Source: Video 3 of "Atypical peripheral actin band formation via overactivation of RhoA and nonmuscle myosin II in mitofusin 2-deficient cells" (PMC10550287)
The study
The authors use cultured mouse embryonic fibroblasts (MEFs) to ask what mitofusin 2 (MFN2), a protein of the outer mitochondrial membrane, does in cell shape, cytoskeletal organisation, spreading and migration. They compare wild-type cells with cells lacking the Mfn2 gene.

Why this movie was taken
To test the part played by cytosolic calcium, using BAPTA-AM (20 µM), an intracellular calcium chelator; DMSO is the vehicle control. Four panels: top left, wild type + DMSO; top right, wild type + BAPTA; bottom left, Mfn2-/- + DMSO; bottom right, Mfn2-/- + BAPTA. Cells were replated in fibrinogen-coated µ-slide wells and filmed by transmitted light (20x phase lens), with no fluorescent marker. Coloured lines are tracks of individual cells, used to measure velocity; the colours do not report any molecule. One image every 10 min; the printed clock (h:min) runs from 00:00 to 14:40 (the caption says 14 h 30 min). Scale bar 50 µm.

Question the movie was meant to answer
How do cells of each genotype spread and move over time, and does chelating intracellular calcium make any difference?

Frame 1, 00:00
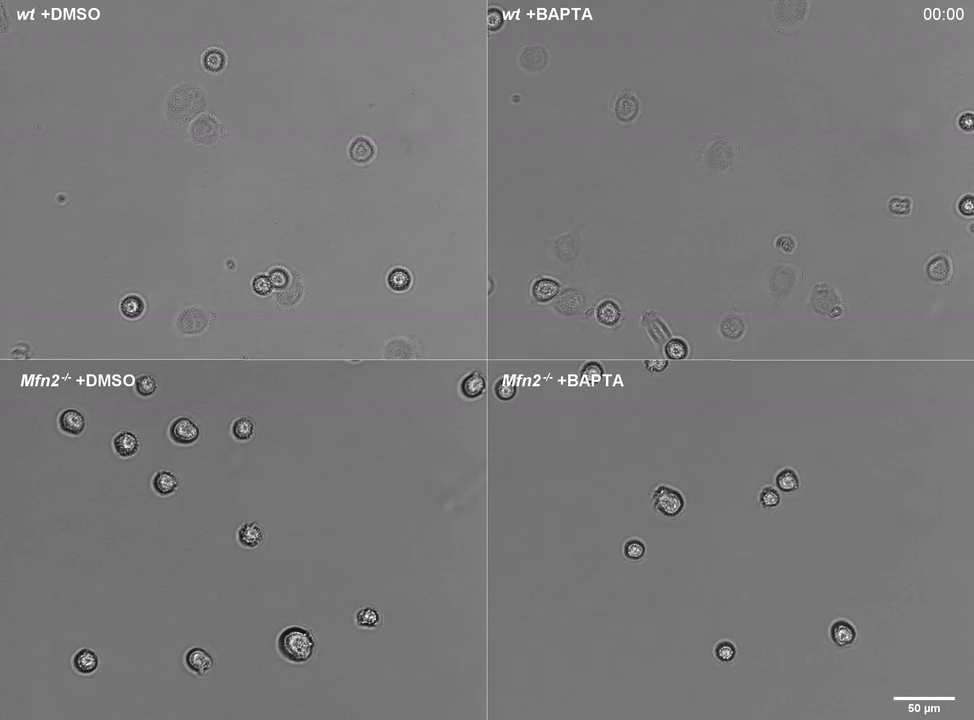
Fibroblasts lifted from their dish lose their adhesions and round up, so replating makes each one rebuild its shape. Integrins bind the fibrinogen coat, actin polymerisation pushes a thin lamella outward, and myosin II contraction, working against the adhesions, later helps polarise the cell so it can crawl. Calcium feeds into this balance, since calcium-calmodulin activates myosin light-chain kinase and calcium also affects adhesion turnover. MFN2 fuses mitochondria and, in other work, is thought to tether them to the ER, where calcium is passed between the two, although electron microscopy of Mfn2-/- MEFs found more contact, not less (PMC3460865). Losing it could still disturb cytosolic calcium; BAPTA, by buffering that calcium, tests whether it shapes spreading and movement.

The genotypes already differ. Several wild-type cells, with or without BAPTA, have flattened into thin, low-contrast discs with a broad rim around the nuclear region, while neighbours are still round and refractile. Most spread cells are roughly radial, so they have attached but not yet chosen a front; one BAPTA-treated wild-type cell is already drawn out. The Mfn2-/- cells in both panels are all still thick and rounded, some with a knobbly outline that may be blebs. Clock zero is evidently not the moment of plating, so the knockouts probably spread later, though unequal time since seeding could contribute. BAPTA has no obvious effect yet, and one frame cannot show movement.

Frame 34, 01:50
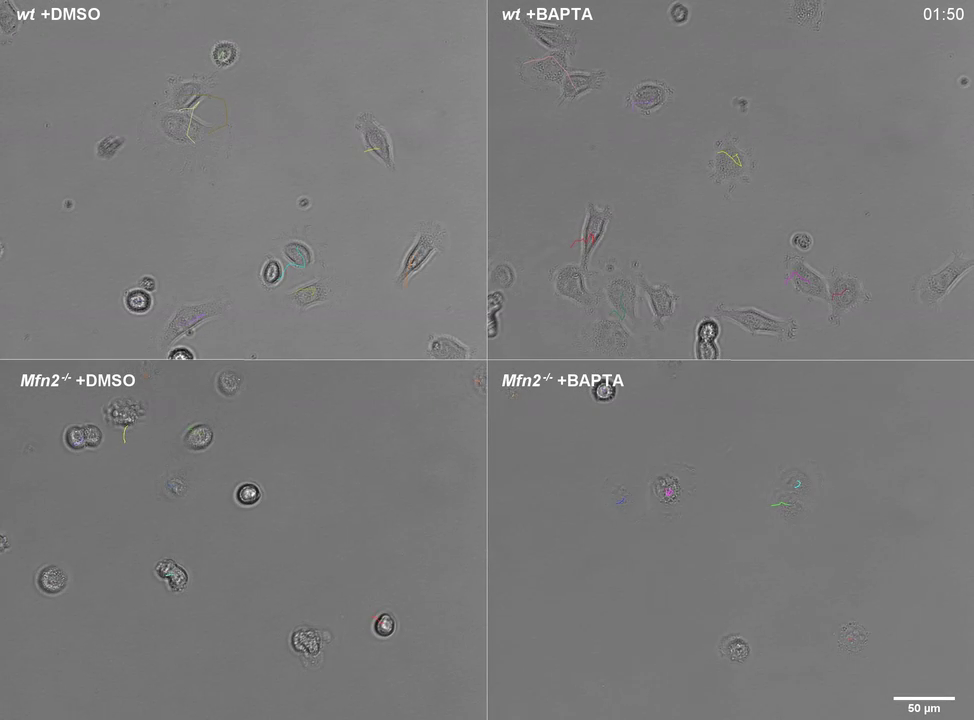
Wild-type cells are now breaking symmetry: the first spindle forms by 00:20, and by 01:50 many former discs are spindles or polygons with protruding ends in both DMSO and BAPTA. Myosin contraction pulling against adhesions at opposite ends probably drives this. Spreading is reversible even here: one BAPTA-treated wild-type disc becomes a sphere at 00:40 and is flat again by 01:10.

The knockouts were delayed rather than unable to attach. Some flatten within 20-30 minutes, but they stay radial and choose no front. With DMSO, one thin disc draws in to a lens at 01:30, a sphere at 01:40 and a constricted body at 01:50, the sequence of mitotic rounding and cytokinesis. Another rounds up and is two joined bodies by 01:40. The largest DMSO knockout meets a different end: it throws out large blebs from 00:10 to 01:20, then within ten minutes loses its bright halo and becomes a still, granular remnant. Its membrane has probably failed and the cell has died.

With BAPTA, most knockouts flatten and stay thin, barely moving. Buffering calcium may relieve excess myosin activation, but there are few cells, and polarity is not restored.

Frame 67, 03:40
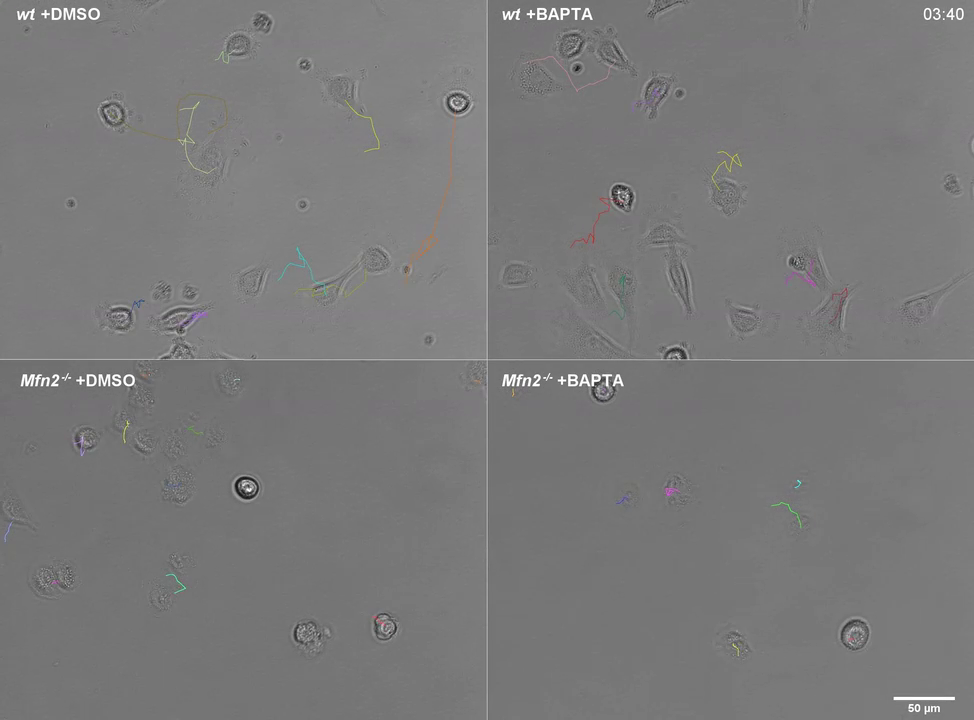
Wild-type cells now crawl in a stick-slip cycle. In DMSO, a spindle well over 100 µm long stretches between a fanned front and a thin, anchored tail. Between 03:10 and 03:20 the tail gives way and the body jumps about 35 µm, leaving what looks like a membrane remnant, then rounds up. Stored actomyosin tension probably drives this recoil once rear adhesions fail. A cell leaving its neighbour also elongates, then rounds. One wild-type sphere starts to spread only around 03:00, so late spreading is not unique to knockouts. BAPTA-treated wild-type cells still polarise and move, so this dose does not block the machinery.

DMSO knockouts are busy dividing: five complete it in this interval, from the furrowed cell, two bodies at 02:00, to a pair appearing at 03:30. A cell that rounds at 02:00 is two bodies by 02:10, and its daughters are flattening by 02:40. Daughters respread quickly but mostly stay radial with short tracks, pointing to weak polarity more than failed attachment. One small sphere flattens partway at 02:20 behind a blebbing rim and is drawing in again by 03:40, so its adhesion is not holding.

As DMSO knockouts flatten too, the apparent BAPTA benefit shrinks. BAPTA-treated knockouts stay mostly thin and slow; one flat cell rounds abruptly at 03:30, perhaps entering mitosis.

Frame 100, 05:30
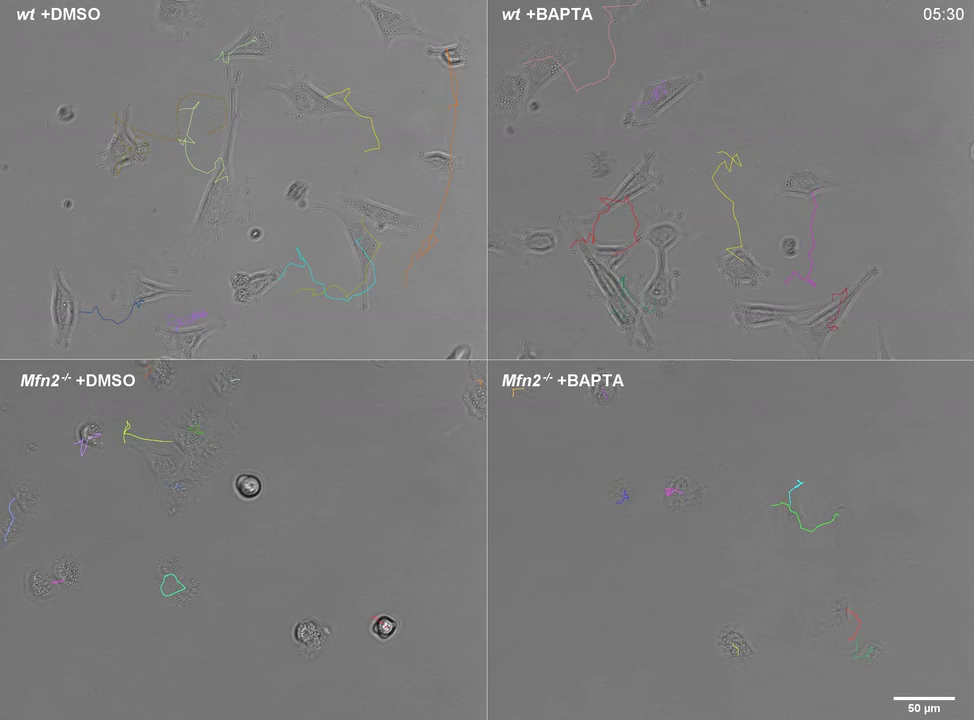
Division and crawling now run side by side in wild-type cells, and daughters recover polarity quickly. With DMSO, one cell is a refractile sphere by 04:00, two bodies by 04:40 and two elongated or angular daughters by 05:30. The cell that jumped and rounded earlier is paired at 05:00, then separates and flattens by 05:30. Its long rounding was therefore mitotic rather than simple recoil, and adhesion loss on entering mitosis may have helped free the tail. Other cells round and respread without visible division, so rounding alone is ambiguous. BAPTA-treated wild-type cells still form spindles and travel tens of micrometres.

Mfn2-/- cells spread without establishing a lasting direction. One DMSO knockout circles back to its start, although another shifts about 40 µm near a thin, angular group, so motility is reduced, not abolished. The partly spread knockout pulls fully back into a blebbing sphere by about 04:20, as if cortical contraction outruns its adhesions. With BAPTA, the suspected mitotic cell is two bodies at 03:50 and both are thin by 04:10, when a second knockout also pairs, so division persists. These knockouts flatten but stay mostly radial; one moves along a shallow arc without becoming a spindle, and calcium buffering has not visibly restored polarity.

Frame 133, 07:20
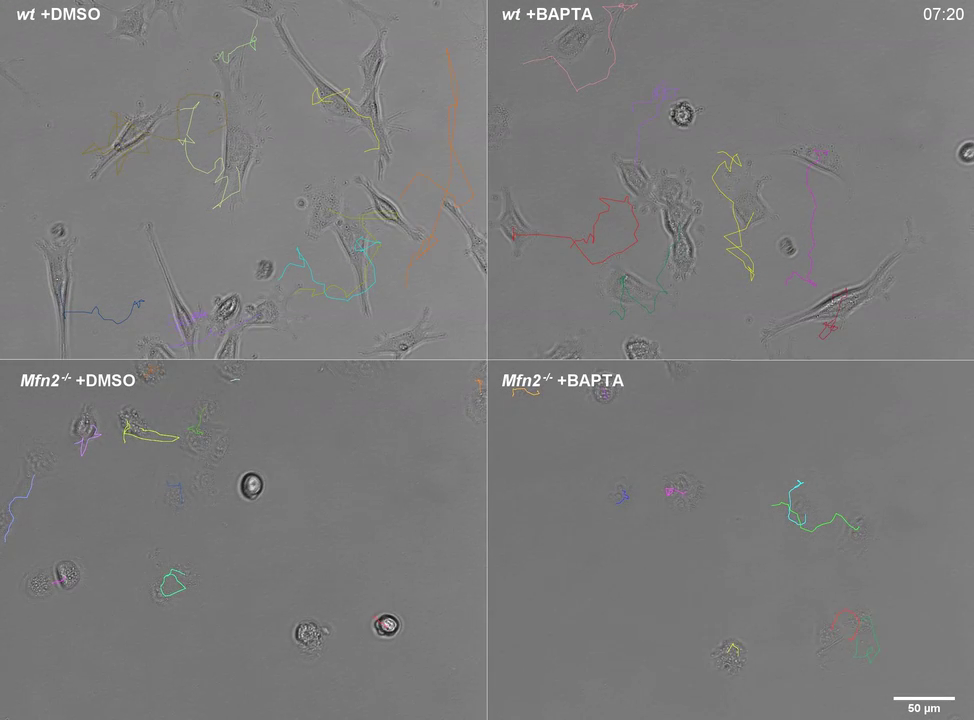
Wild-type cells are converting contractile polarity into long spindles and lasting displacement. With DMSO, several stretch to about 100 µm or more, probably by protruding at one end while the other stays anchored. Rounded cells seen at 06:00 and 06:40 give way to spindles by 07:20, and one track branches, consistent with division. With BAPTA, a wild-type cell covers roughly 60 µm in a nearly straight run between about 06:20 and 07:00, so the chelator has not stopped persistent crawling.

The DMSO knockout that had shifted about 40 µm has now turned back almost to its start, while another, at the field edge, keeps going and is about 60 µm from where its track began. Mfn2-/- cells can therefore move their bodies, but often fail to hold one front active while suppressing others. Two knockouts stay spherical in this interval, too long for ordinary mitosis, but their outlines keep bulging, so both look alive and contractile; failed or unstable spreading could explain this. The granular remnant is motionless.

BAPTA-treated knockouts remain thin and mostly radial. Some wander in loops or short turns; one sends out a slender process around 06:20, but the body does not become a lasting spindle, so calcium buffering still shows no clear rescue of polarity.

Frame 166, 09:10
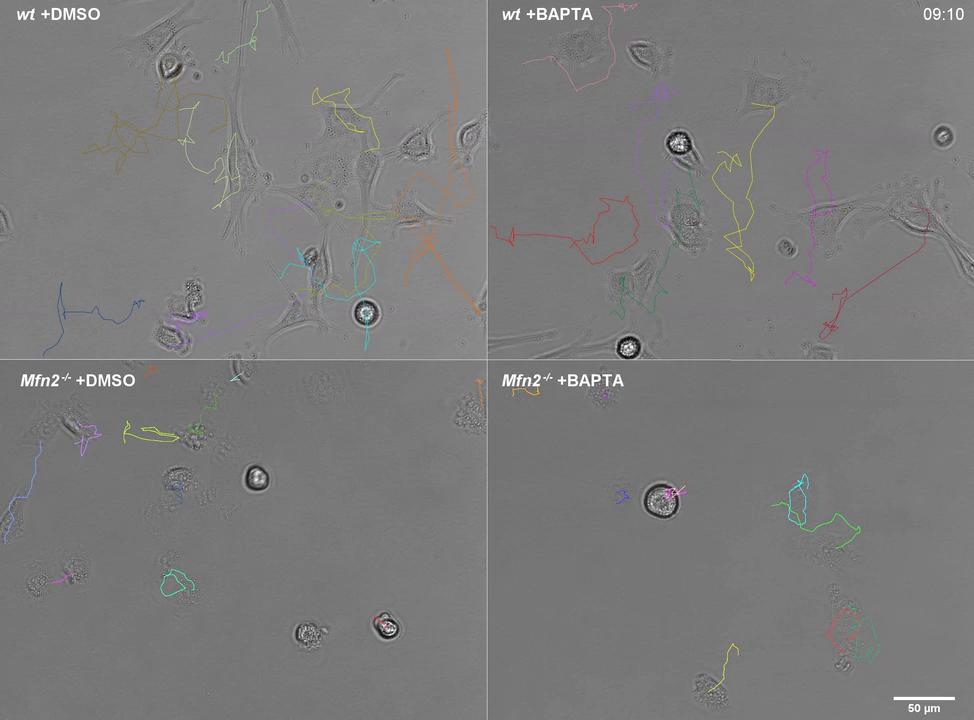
Wild-type cells repeatedly switch between strongly adherent spindles and weakly adherent spheres. With DMSO, a slender spindle still stretched at 08:50 is a refractile sphere by 09:10; others round and spread again, so rounding alone does not prove division. With BAPTA, a spindle rounds at 08:30 and has spread into an angular, probably paired form by 09:10, consistent with mitosis and quick readhesion. Two other BAPTA-treated wild-type cells travel roughly 80 µm, one pulling its body toward the far end of its spindle, so polarised traction persists under this dose of chelator.

Mfn2-/- cells remain mostly radial. A BAPTA-treated knockout is still flat at 09:00 and a large sphere by 09:10, probably by mitotic rounding; cortical contraction is therefore still possible with calcium buffered, and it acts within ten minutes. Another shifts about 30 µm without becoming a spindle, a third loops back, and a fourth carries a long thin process with a small fanned end around 08:20. With DMSO, one knockout retraces its path and the long-lived spheres still fail to spread, though they keep bulging. Calcium buffering still shows no clear rescue.

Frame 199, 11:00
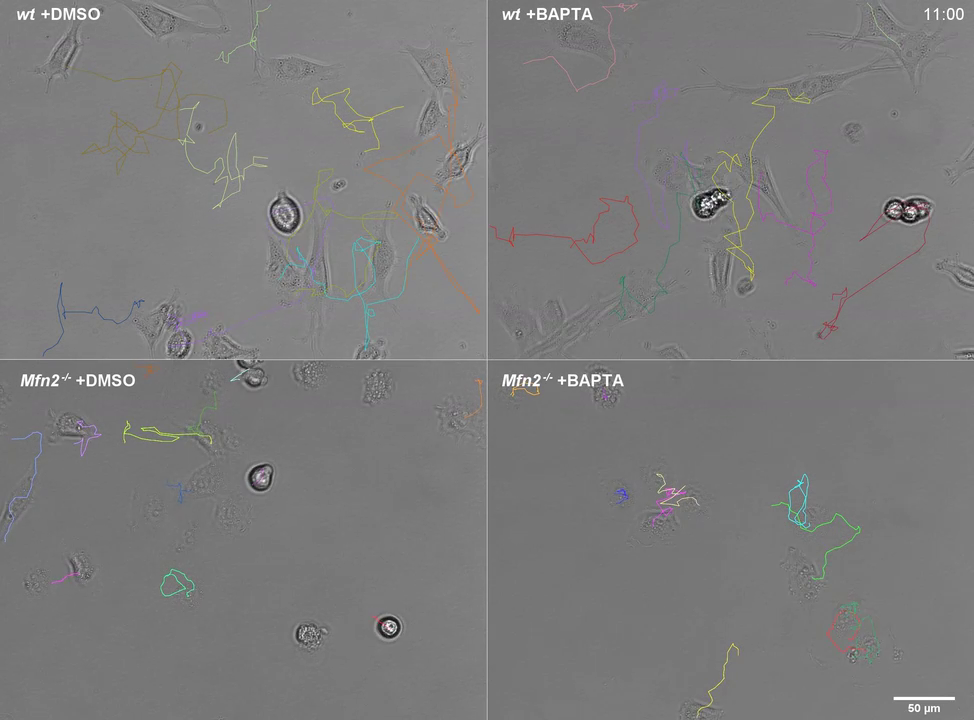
Division now separates recovery of adhesion from recovery of polarity. The BAPTA-treated Mfn2-/- sphere was mitotic, as suspected: it is a lobed cluster at 09:30, flattens by 09:40-09:50 and its track forks, but the daughters stay thin and jitter near their birthplace. A DMSO knockout also divides, pairing at 09:40 and then flattening. Its daughters crawl apart with a taut strand still joining them at 10:40 and are separate discs by 10:50, so knockouts can pull in opposite directions before relaxing to radial shapes. Wild-type daughters behave differently. With DMSO, a sphere pairs at 09:50 and one daughter's track runs tens of micrometres away; with BAPTA, another sphere gives way to spindles by 10:20. MFN2 loss therefore probably impairs front-rear organisation more than mitotic exit or respreading.

Several BAPTA-treated wild-type cells round, and by 11:00 two groups are lobed, refractile clusters. Division, cortical blebbing or stress could explain these. One sphere lasts from 09:00 to 10:50 and has given way to flattened cells at 11:00.

Calcium buffering still gives no clear rescue: one knockout shifts about 30 µm without becoming a spindle. The DMSO knockout spheres remain unspread, and the smaller one blebs repeatedly between 09:10 and 10:40, a sign of active cortical contraction without stable adhesion.

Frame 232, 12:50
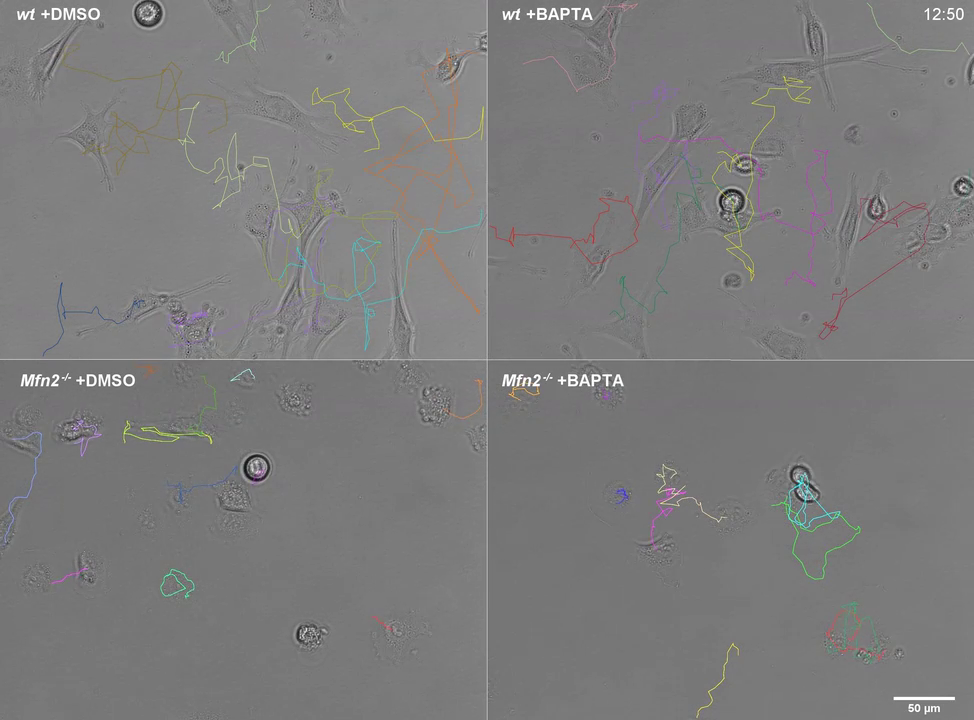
Wild-type cells release rounded states into polarised ones within tens of minutes, with or without calcium buffering. With BAPTA, the lobed clusters I suspected might be stressed are largely viable: one sheds a thin cell that has become a spindle by 11:50, and its remaining pair stays refractile until 12:10, then flattens with protruding edges by 12:30. The other flattens too, though a sphere is back there at 12:50. With DMSO, a sphere turns lobed at 12:00 and angular spindles occupy its place by 12:30, consistent with division.

The small, blebbing DMSO knockout sphere finally spreads: it loosens from 11:30, is a thin disc by 12:10 and is broad by 12:50. It had spread partway at 02:20 and withdrawn, so it was unable to hold a spread shape rather than unable to attach. One other sphere remains, its outline bulging until 12:30 and then smooth and slightly larger from 12:40, perhaps entering mitosis. A further knockout rounds at 12:00 and divides by 12:20.

With BAPTA, a knockout is a lens at 12:30, a sphere at 12:40 and two bodies by 12:50, so it divides. The earlier daughters have drifted apart, and one now has a broad lamella ahead and a thick, bowed rear edge. That is a front-rear axis, short of a spindle, so polarity is at most partly recovered.

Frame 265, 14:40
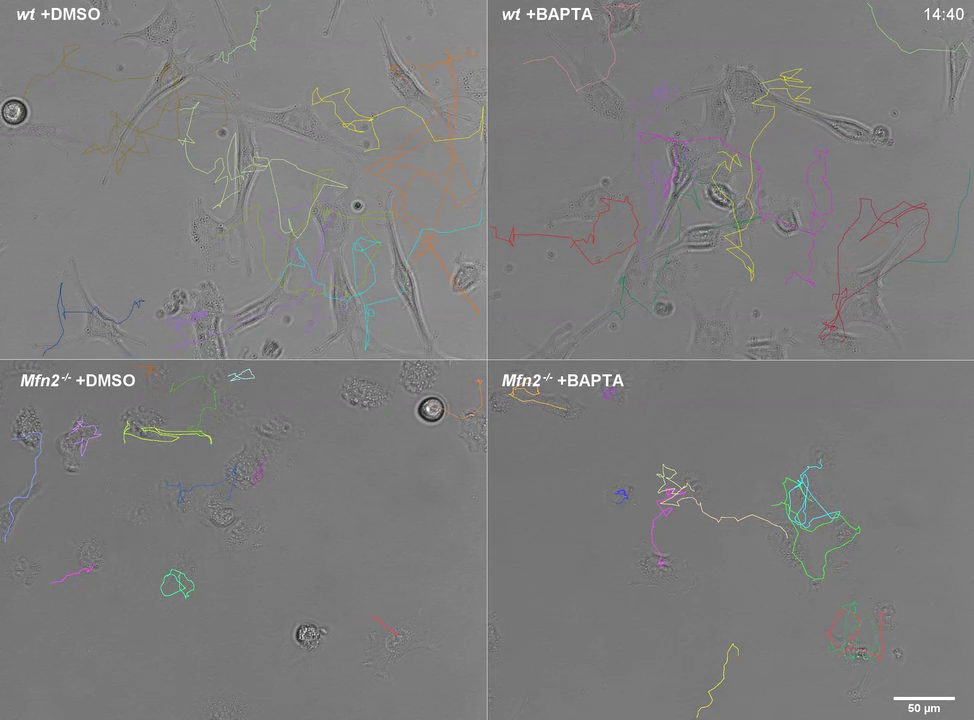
Both genotypes complete division and readhere to the end; the lasting difference is in what shape they build afterwards. With DMSO, the last knockout sphere splits at 13:00 and its daughters are flattening by 13:20, so that sphere was mitotic at the end. A neighbour follows, paired at 13:40; one daughter is spreading by 14:10 and the other is thin only after 14:20. The granular body has not changed shape and is almost certainly a dead remnant, not a slow spreader. With BAPTA, the knockout pair is flat within about 10 minutes, faster than a wild-type pair that stays refractile from 13:20 to 14:20, so slow readhesion is not specific to MFN2 loss.

Wild-type cells keep forming long spindles with either treatment, and one BAPTA-treated cell's track adds roughly 100 µm. One BAPTA-treated knockout runs about 50 µm fairly straight. Another is drawn out at 13:40 with a tapering tail; ten minutes later it is a sphere, leaving the tail end on the substrate, then divides at 14:00, and its daughters are flat by 14:10. A third bears a long thin process. Calcium-buffered knockouts can therefore polarise at times, though most end thin and spread-out. Buffering does not visibly stop wild-type crawling, and any rescue of knockout polarity is partial.

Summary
Replated fibroblasts must attach, spread evenly, then break symmetry so that actin protrusion at one end and myosin contraction at the other can carry the cell. At 00:00, many wild-type cells were already thin discs, whereas every Mfn2-/- cell was rounded. By 01:50, wild-type cells were elongating. By 03:40 they crawled in a stretch-and-release cycle, and by 07:20 several DMSO spindles exceeded about 100 µm. BAPTA-treated wild-type cells also formed long spindles and crawled.

Most knockouts flattened within the first few hours but stayed mostly radial and granular, with looping or reversing tracks. Cells of both genotypes rounded, divided and readhered; five DMSO knockouts divided between 01:50 and 03:40 alone. Wild-type daughters rebuilt spindles, while knockout daughters generally returned to discs. One DMSO knockout spread partway at 02:20, withdrew into a blebbing sphere and spread again only around 12:00. The largest blebbed violently, collapsed between 01:20 and 01:30 and lay motionless afterwards, probably dead. The persistent knockout defect therefore lies in building and keeping a front-rear axis, probably through altered contractility or adhesion, neither of which is measured here.

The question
The movement part is answered clearly. By 14:40, the median greatest span of a tracked path is about 145 µm for wild type with DMSO and 120 µm with BAPTA, but about 35 µm for DMSO knockouts. Late spreading is less certain: all knockouts start round here, but in another movie of the same study (Video 7) some DMSO-treated knockouts are already flat in the first frame, so time since seeding may contribute.

The calcium part is answered only partly. BAPTA does not visibly stop wild-type polarisation or crawling (07:20, 14:40). BAPTA-treated knockouts span about 55 µm, more than with DMSO, but with 12 and 10 tracks the difference is not significant (rank test, p about 0.25). A few briefly show a front and rear: one daughter is fan-shaped at 12:20, and another cell tapers to a tail at 13:40. With few cells, one field per condition and no calcium readout, the movie is compatible with partial rescue but does not establish it.

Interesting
1. One DMSO knockout stays a sphere from the start until it divides at 13:00. Its outline bulges until 12:30 and then turns smooth and slightly larger, which favours an unspread interphase cell that entered mitosis late over a long mitotic arrest. Confidence is low: it is one cell. Imaging H2B-GFP with a cell-cycle reporter in both genotypes would distinguish these.

2. Knockout daughters respread quickly, unlike some cells after replating. Mitotic cells keep retraction fibres that guide daughters back over the mother's footprint in other cells (PMC7614879), which could bypass slow adhesion formation. Confidence is moderate that respreading is quick, low on the cause. Paxillin and active integrin β1 could be imaged after replating and after division, using freshly coated or patterned fibrinogen.

3. Some knockouts retrace almost the same path; one DMSO cell shuttles along a line of about 75 µm. It may follow deposited matrix, or alternate between two competing fronts. Confidence is moderate for the reversals, low for the mechanism. Labelled fibronectin and Rac and RhoA biosensors would test each idea; re-expressing MFN2 should show whether its loss causes the reversals.

